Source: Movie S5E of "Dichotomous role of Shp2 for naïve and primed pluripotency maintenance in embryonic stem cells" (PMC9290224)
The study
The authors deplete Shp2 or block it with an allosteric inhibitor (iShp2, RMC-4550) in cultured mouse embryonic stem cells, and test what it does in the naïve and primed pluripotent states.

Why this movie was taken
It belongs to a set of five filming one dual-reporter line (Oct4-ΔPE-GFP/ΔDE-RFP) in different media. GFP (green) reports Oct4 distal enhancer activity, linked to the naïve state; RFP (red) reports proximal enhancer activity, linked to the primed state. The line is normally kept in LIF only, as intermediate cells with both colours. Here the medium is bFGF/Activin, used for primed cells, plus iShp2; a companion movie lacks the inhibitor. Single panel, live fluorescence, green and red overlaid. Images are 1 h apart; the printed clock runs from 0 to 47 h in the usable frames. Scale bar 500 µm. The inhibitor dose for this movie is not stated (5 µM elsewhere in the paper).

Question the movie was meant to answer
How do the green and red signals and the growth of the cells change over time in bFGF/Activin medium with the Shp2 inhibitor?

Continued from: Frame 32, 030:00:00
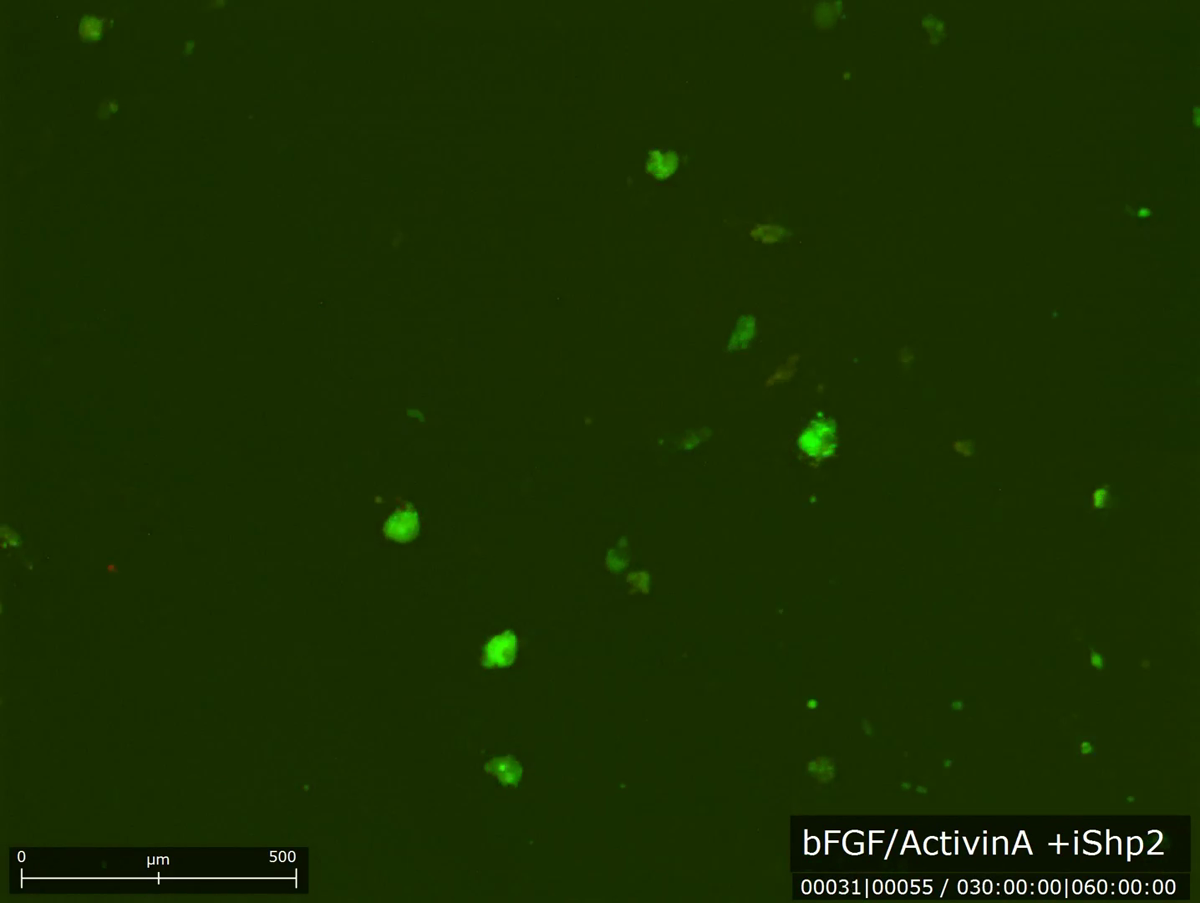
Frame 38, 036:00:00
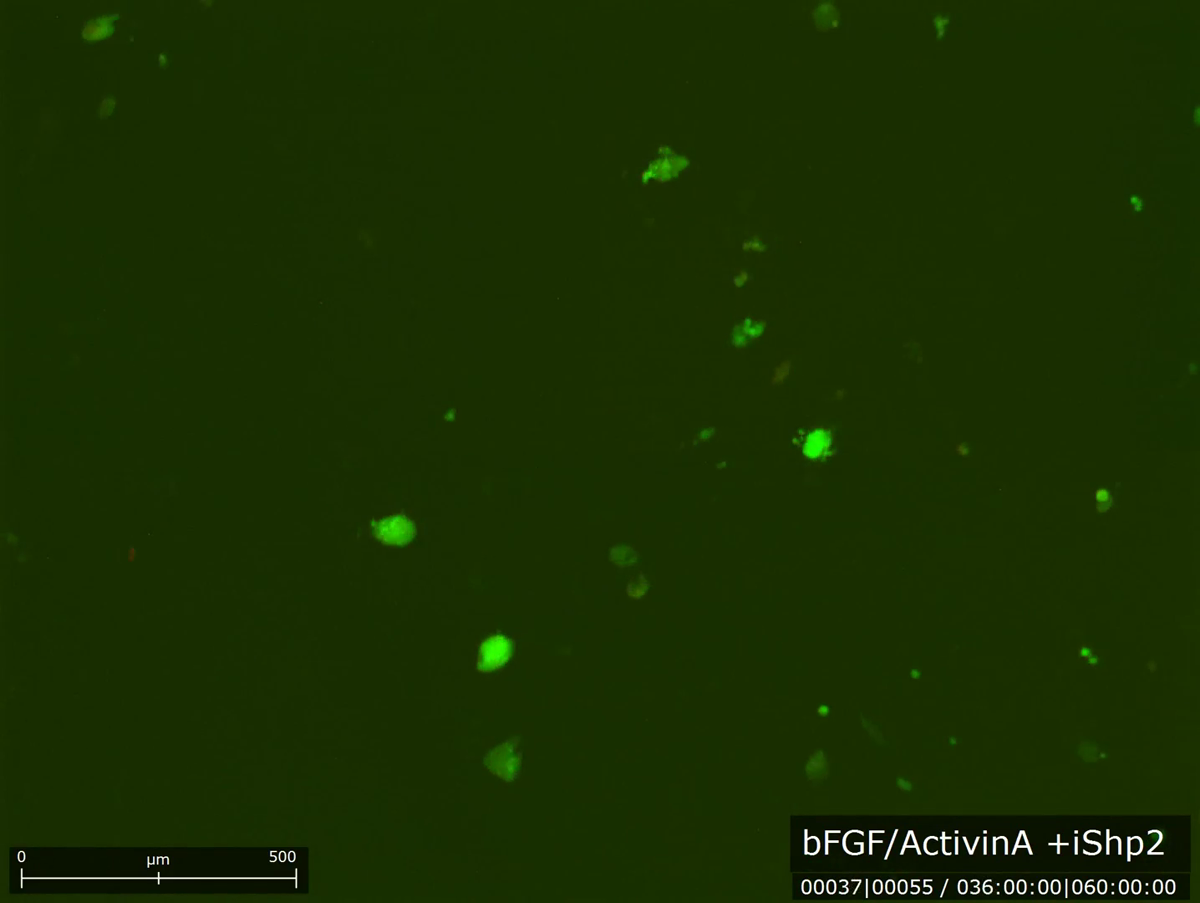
The remaining cells now include some that re-adhere and spread and others that keep dying, with still no shift toward RFP. The lowest colony loses its bright bleb and flattens into a broad, dimmer triangle by about 34 h, so its earlier blebbing did not doom the whole colony. It dims mostly because it spreads: its footprint grows by nearly a third while its summed GFP falls only slightly. The two brightest compact colonies behave differently, keeping or slightly raising their summed GFP without spreading, so their brightness is not a matter of thickness alone. The group near the upper left corner also elongates.

Death continues elsewhere: the upper lobed colony turns ragged and beaded from about 33 h, and the group carrying both reporters below it shrinks, then lies as two pieces by 36 h. The largest colony is reduced to a bright core fringed by fragments, probably apoptotic.

The round colony briefly shows a GFP-poor spot at 31 h, then small dots beside it at 32–33 h, which fits cell expulsion. It stays compact without growing, so any division is probably offset by loss.

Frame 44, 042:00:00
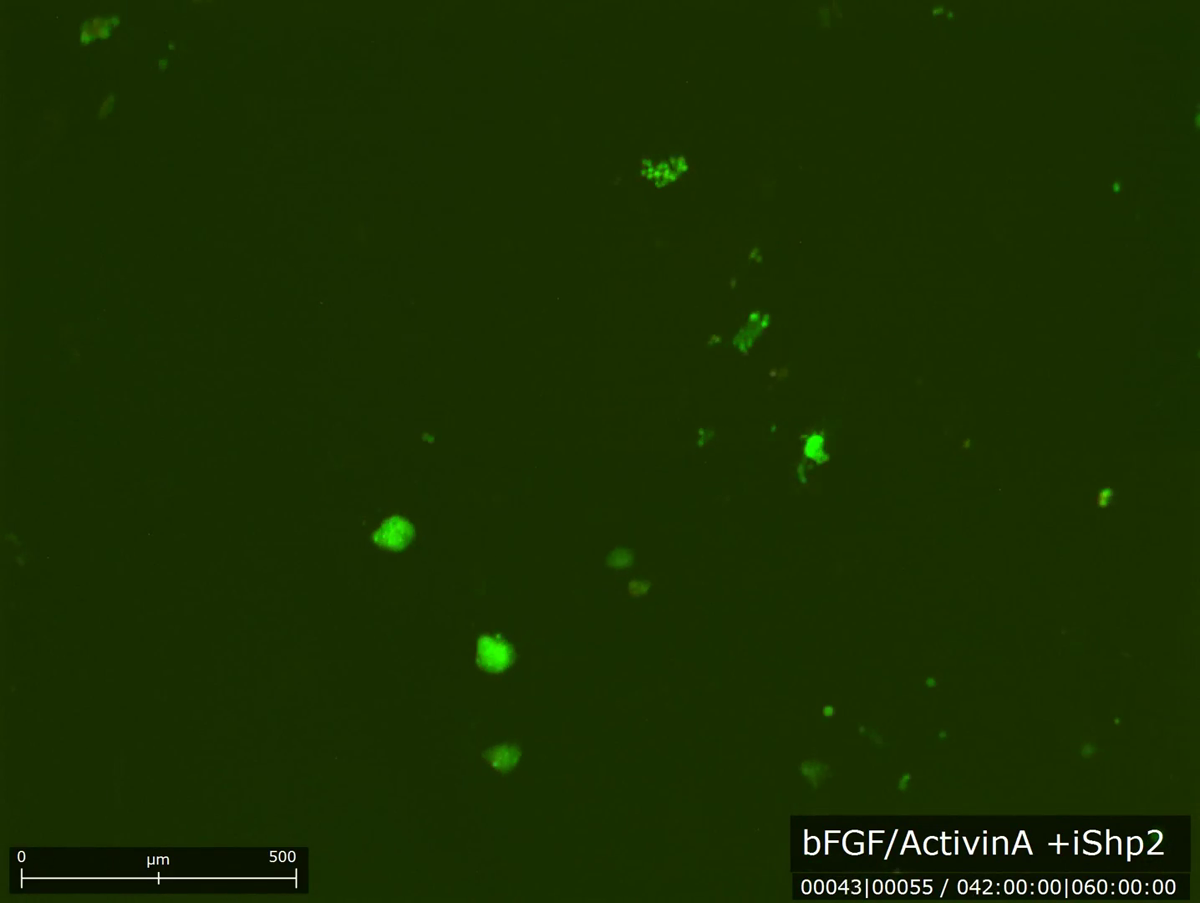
The culture keeps shrinking by fragmentation, while two compact GFP-rich colonies hold and even gain signal. The lowest colony pulls its triangular outline back into a smaller oval, so its spreading did not mark lasting recovery. The group near the upper left corner stays drawn out until about 41 h and then turns lumpy, still in one piece and the same size.

The upper lobed colony loses its continuous body hour by hour and is a cluster of separate bright dots by 42 h, as expected if apoptosis runs through neighbouring cells asynchronously. The GFP-rich group above the largest colony also becomes beaded with bright dots. The largest colony's GFP-rich core narrows and a strand of fragments trails from its lower edge by 42 h. At the far right, a dim cell group with one bright body condenses into a small remnant.

The formerly RFP-capped colony draws in a short taper, and the round colony below it, which had become lens-shaped, rounds up again with a knobbly edge. Each gains about a tenth or more in summed GFP, and the round colony enlarges slightly, so these cells are alive and may be dividing slowly. A small cell group near the centre keeps both reporters without fragmenting, yet nowhere does RFP increase. Tight cell contacts may protect the compact colonies, or they may simply contain more resistant naïve-like cells.

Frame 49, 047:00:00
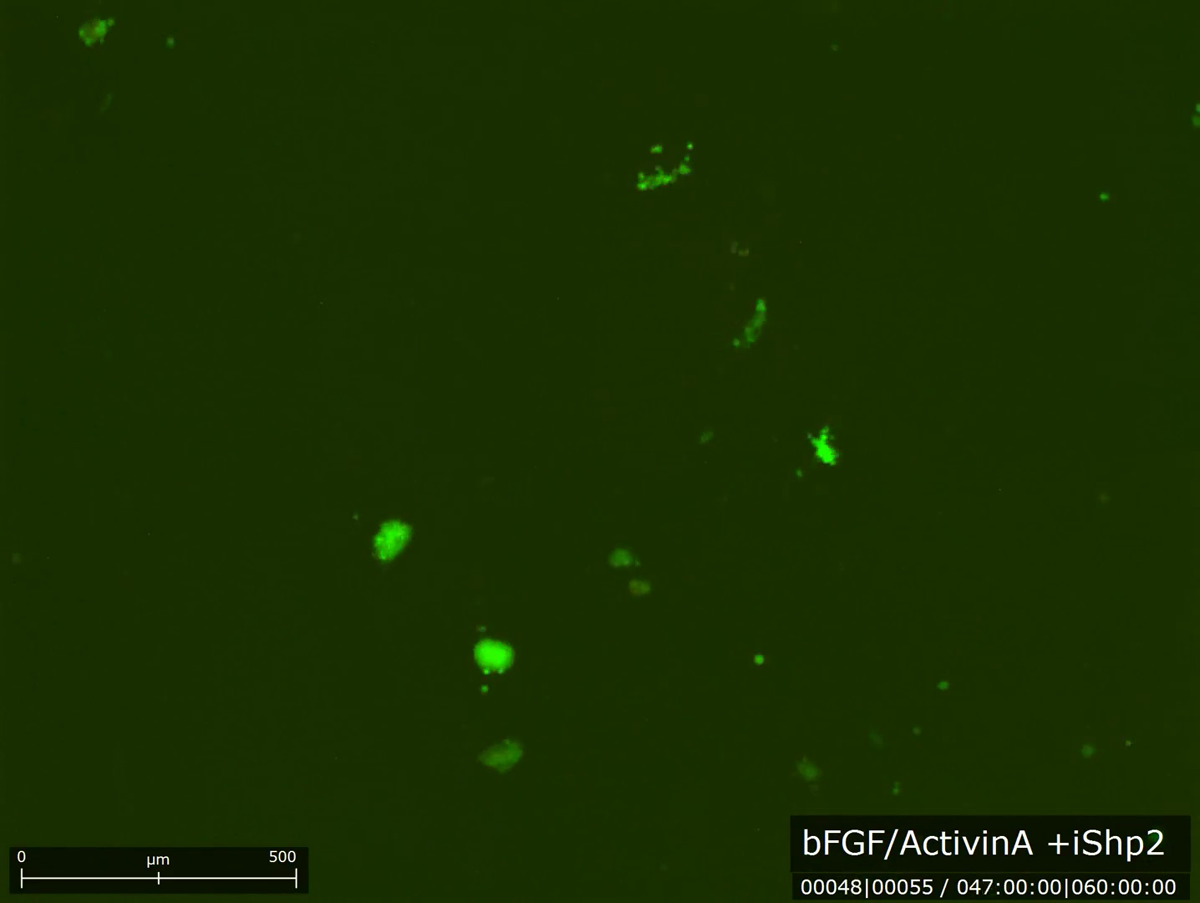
By 47 h, the culture is still losing cells without net expansion, and no colony gains RFP, so priming remains undetected. The cells cover about a third of their starting ground. The upper fragmented colony disperses into a thin string of dots, and the largest colony's core turns jagged as its trailing strand breaks away. The far-right remnant, carrying both reporters, vanishes between 45 and 46 h, fitting detachment or final lysis.

Even the most compact survivors are changing. The formerly RFP-capped colony becomes an oval, while the round colony below it releases small bodies from its upper edge and then its lower edge, probably dying cells expelled from a still-cohesive mass; its footprint and summed GFP hold. The lowest colony lengthens again, suggesting renewed adhesion without clear growth.

A dim pair near the centre holds its size, and one member keeps both reporters. Overall, GFP persists in a shrinking minority, and total RFP is below a tenth of its starting level. In the companion movie without the inhibitor, colonies also fail to expand lastingly, but they keep about 70% of their ground and nearly all their RFP. The deeper loss here fits weakened FGF-ERK signalling, while poor growth itself belongs partly to this medium.

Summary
Oct4 reporter cells start as sparse, mixed colonies: GFP reports distal, naïve-type enhancer activity and RFP proximal, primed-type activity. In other work, Shp2 links bFGF receptors to Ras–ERK, while Activin signals through SMAD2/3, so iShp2 should weaken mainly the FGF branch. During 0–11 h, colonies reshape, tighten and mix internally; covered area rises about a tenth and RFP by up to a quarter. Isolated losses begin at 7–10 h, fragmentation spreads from about 13 h, and by 29 h RFP-containing cells have mostly disappeared: the largest colony loses most of its mixed-signal side, two RFP-rich colonies vanish or shrink to remnants, and the RFP-capped colony becomes almost wholly GFP-rich. Death also reaches GFP-rich groups. At 29–30 h, handling shared with the companion cultures dislodges debris, so that abrupt loss is not a death wave. Some cells respread by 36 h, but the culture keeps shrinking. By 47 h, covered area is about a third of the start. The upper colony is a string of fragments and the largest a jagged core, while two cohesive colonies have gained GFP about three- to fourfold at an unchanged footprint.

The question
The movie answers the descriptive question clearly. Total RFP peaks at about 7–11 h, falls to a third by 29 h and below a tenth by 47 h; total GFP stays near its starting level to 29 h and then declines by about a quarter, concentrated in ever fewer colonies. The typical colony's RFP-to-GFP ratio falls about fourfold. Growth is limited to modest, local enlargement and ends in net loss.

The inhibitor-free companion sharpens the cause. There, covered area rises by nearly 30% to about 16 h, then falls to about 70% of the start; RFP doubles by 16 h and ends near its starting level, and several surviving colonies gain RFP. Cells in serum and LIF more than double their area and also gain RFP. Poor lasting growth therefore belongs partly to bFGF/Activin medium, whereas the deeper cell loss and the collapse of RFP accompany the inhibitor. Bleaching alone is unlikely, because RFP survives in the companions. The comparison rests on one field per condition with different starting mixtures, and selective death cannot be fully separated from enhancer switching. ERK activity is not reported either: in FGF-receptor-driven cancer cells, ERK rebounds within hours of Shp2 inhibition [PMC6980623].

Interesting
First, mosaic colonies lose RFP-containing cells while their GFP-rich neighbours remain (11–29 h): the largest colony loses about 80% of its RFP but only a quarter of its GFP. Proximal-enhancer users may depend more on FGF–ERK survival signals, neighbours may outcompete them, or primed-like cells may simply die more easily, given their low apoptotic threshold in other work [PMC4197944]. The loss is clear, the cause uncertain. Sorted GFP-high and RFP-high cells, cultured apart and mixed with a caspase reporter, would separate these ideas.

Second, the compact colony below the formerly RFP-capped one begins with both reporters, nearly triples its summed GFP and loses about half its RFP while its footprint stays the same. Compaction alone cannot add signal. A comparable colony without the inhibitor also triples its GFP but keeps its RFP, so the RFP loss is the feature that goes with the inhibitor. Reduced ERK activity might return some cells toward naïve enhancer use; loss of RFP cells and growth in layers of GFP cells could do the same. My confidence is low to moderate. Single-cell tracking with separate channels, a nuclear marker and an ERK reporter would test it.

Third, that same colony releases small bodies near 47 h yet stays cohesive. It may expel dying cells and preserve contacts. My confidence is moderate; membrane and caspase imaging, with E-cadherin blockade, would test it.

